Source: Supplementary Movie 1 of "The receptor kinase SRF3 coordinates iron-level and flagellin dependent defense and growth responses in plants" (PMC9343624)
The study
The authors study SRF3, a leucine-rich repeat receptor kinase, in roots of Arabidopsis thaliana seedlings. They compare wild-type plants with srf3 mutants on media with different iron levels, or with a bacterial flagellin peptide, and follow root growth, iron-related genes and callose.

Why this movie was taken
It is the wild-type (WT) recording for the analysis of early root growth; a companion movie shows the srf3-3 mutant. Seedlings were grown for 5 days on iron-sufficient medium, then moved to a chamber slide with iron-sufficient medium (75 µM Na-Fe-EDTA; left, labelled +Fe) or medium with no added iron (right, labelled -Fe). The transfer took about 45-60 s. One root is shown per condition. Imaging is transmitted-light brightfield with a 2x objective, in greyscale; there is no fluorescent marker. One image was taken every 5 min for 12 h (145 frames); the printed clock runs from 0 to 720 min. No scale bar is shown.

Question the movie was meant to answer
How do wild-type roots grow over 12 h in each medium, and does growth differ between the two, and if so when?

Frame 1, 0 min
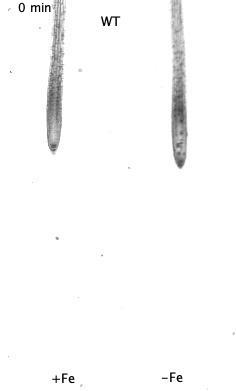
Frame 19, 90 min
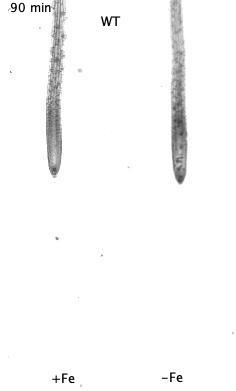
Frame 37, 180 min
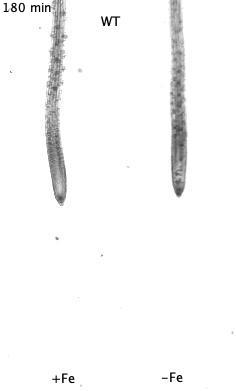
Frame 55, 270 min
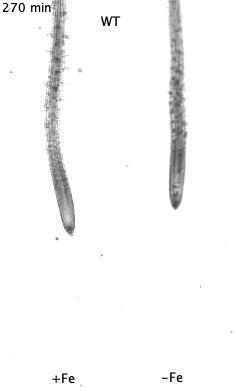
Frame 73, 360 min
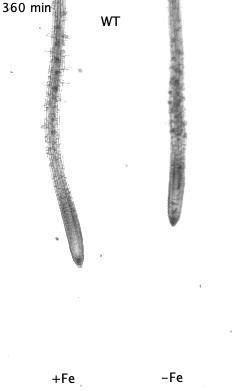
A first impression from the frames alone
The -Fe deficit switches mechanism: weak expansion in a long zone, then near-normal expansion in a short zone. Frames and notes: -Fe tissue first stretches at about 17-18% per hour at its peak over a zone ending six to seven root widths behind the tip. From about 270-360 min it stretches at about 37% per hour, but cells stop near five widths. The dense young zone shortens as well. Established: wall extensibility and the position of elongation exit can be controlled separately. Inference: a fast brake on expansion may lift while a slower change makes cells exit earlier. Tip displacement alone would hide this switch. Recovery from transfer with a smaller growth zone is an equal alternative.

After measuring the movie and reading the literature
Root growth-zone switch also occurs with iron
In the first hours after seedlings are moved to an imaging chamber, roots stretch weakly and then more strongly in a tighter zone; the no-iron root does this, but so do six other roots we could measure, four of them given iron and no active peptide or given iron with flagellin peptide, only sooner.

Two limits come first. No root was filmed without transfer, so a transfer cause cannot be tested here. And there is one root per condition, so no iron effect on timing can be established.

A root lengthens because cells behind the tip stretch in a limited zone. The first reader saw that the no-iron root first stretches weakly over a long zone and later strongly over a short one, and proposed that low iron switches the mechanism of inhibition.

The description is right. Peak stretching rises from 17-23 to 35-39%/h after about four hours, the stretching width halves, and the zone end moves from 7.2 to about 5.5 and then 4.8 root widths behind the tip. Artificially warped frames were recovered accurately, and a model-free estimate shows the same rise, though smaller. The change is staggered: the zone shortens mainly before 150 min, the rate rises at 210-270 min.

The interpretation fails its own test, which was that mock transfers should not show two phases. Peak stretching rises with non-overlapping ranges in 7 of 7 measurable roots, including both iron-sufficient roots and both flg20 mocks. Narrowing is equally clear in 5 of 7, and retreat of the zone end in 6 of 7. Wild-type flg20 goes from 21 to 40%/h and srf3-3 with iron from 19 to 33%/h. In the flagellin movies the view is short early on, so widths and ends there are less certain than peaks.

Some results favour an added iron effect. The no-iron root ends with the shortest reliably fitted zone, shorter than its paired +Fe root. It also recovers late: 210 min (180-240) against 0-120 min in the six others. Against this, the paper's mean no-iron curves diverge steadily in Fig. 2b and Supp. Fig. 9e, with no re-acceleration; only Fig. 2e suggests an early lag. I therefore put an iron-dependent delay at 15%.

The best reading is a general early phase after moving to the chamber, prolonged in this one root. All seedlings were transferred, and the flg20/flg22 averages in Fig. 6b bend at about 1 h, but a similar bend is not clear in Supp. Fig. 9e. The trigger is unknown.

The paper reports slower growth, shorter cells and unchanged meristem length; I found no strain profiles in it. The nearest opened work, osmotically stressed poplar roots, shows growth drop, partial recovery and zone shortening, but peak strain stayed low. This is a modest new case of a known kind, useful mainly as a caution for transfer assays.

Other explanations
1. Iron-specific fast brake plus slower early exit (first reader): about 8%. For: paper's shorter WT -Fe cells at 12 h; shorter zone than the paired +Fe root. Against: two phases also in iron-sufficient roots, the first reader's own refutation criterion.

2. Early phase prolonged by low iron through SRF3: about 15% (compatible with the best explanation). For: time at which smoothed strain reaches 80% of its late value is 210 min (180-240) in WT -Fe against 0-120 min in the six others, srf3-3 -Fe included (90); fitted peaks reach that level at about 240-270 min. Against: n=1 root; the paper's mean WT -Fe curves diverge steadily in Fig. 2b (n=26) and Supp. Fig. 9e (n=50), with no re-acceleration at 4-5 h; only Fig. 2e (n=31) looks like an early lag.

3. Tracking, focus or fitting artefact: <5% for the peak rise. Against: synthetic tests, window test, model-free check, visible tracks in kymographs. For the narrowing in flg roots the risk is higher because of the short view.

4. Ordinary tipward creep of the zone over 12 h contributes to zone shortening: peak position also moves in +Fe WT (5.9 -> 5.0 widths), srf3-3 +Fe (6.0 -> 4.7), srf3-3 flg20 (6.5 -> 4.5), but not in WT flg20 (stays 4.4-4.6 after 2 h).

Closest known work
Nearest opened: PMC5100013 (opened), poplar roots under osmotic stress, tracked by image velocimetry. Same: sharp drop and partial recovery of growth, growth zone shortening with time, peak shifting tipward. Differs: peak strain still halved at 3 h, no recovery; other species and stressor; root not handled.

PMC10671601 (opened): same patch-and-logistic method in Arabidopsis; peak 24-50 %/h; zone length and peak rate vary separately (pin2 has a longer zone, unchanged peak). No transfer time course found in the passages read.

PMC3620058 (not opened, abstract): ammonium lowers both zone length and peak rate in Arabidopsis.

PMC5440667 (not opened, abstract): low phosphate quickly inhibits elongation and slowly inhibits proliferation.

Left as new: weak-then-strong strain profiles in Arabidopsis roots in the first hours in a chamber slide, in seven roots; none of my searches returned such a profile.

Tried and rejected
- Tracking artefact: rejected for the main movie and, for peak strain, in the companion movies.
- Drift: too small.
- Absence in controls: looked for, not found.
- Material residence: stretch from 45 px behind the tip falls in -Fe (5.2 -> 4.6) and in mock flg20 (6.6 -> 4.4), so it does not single out -Fe; the run failed for srf3-3 +Fe.
- A first timing and companion test returned no output and was rerun.
- Unreliable fits not used: srf3-3 flg22 early, srf3-3 -Fe at 600 min (peak 289), the last hour of companion movies (tip speed drops, likely at the frame edge or label). srf3-3 flg20 hourly fits before 180 min (rms 1.4-3.9) and srf3-3 +Fe at 300-540 min (rms 1.6-2.5) are poor; block fits and the model-free check were used instead.

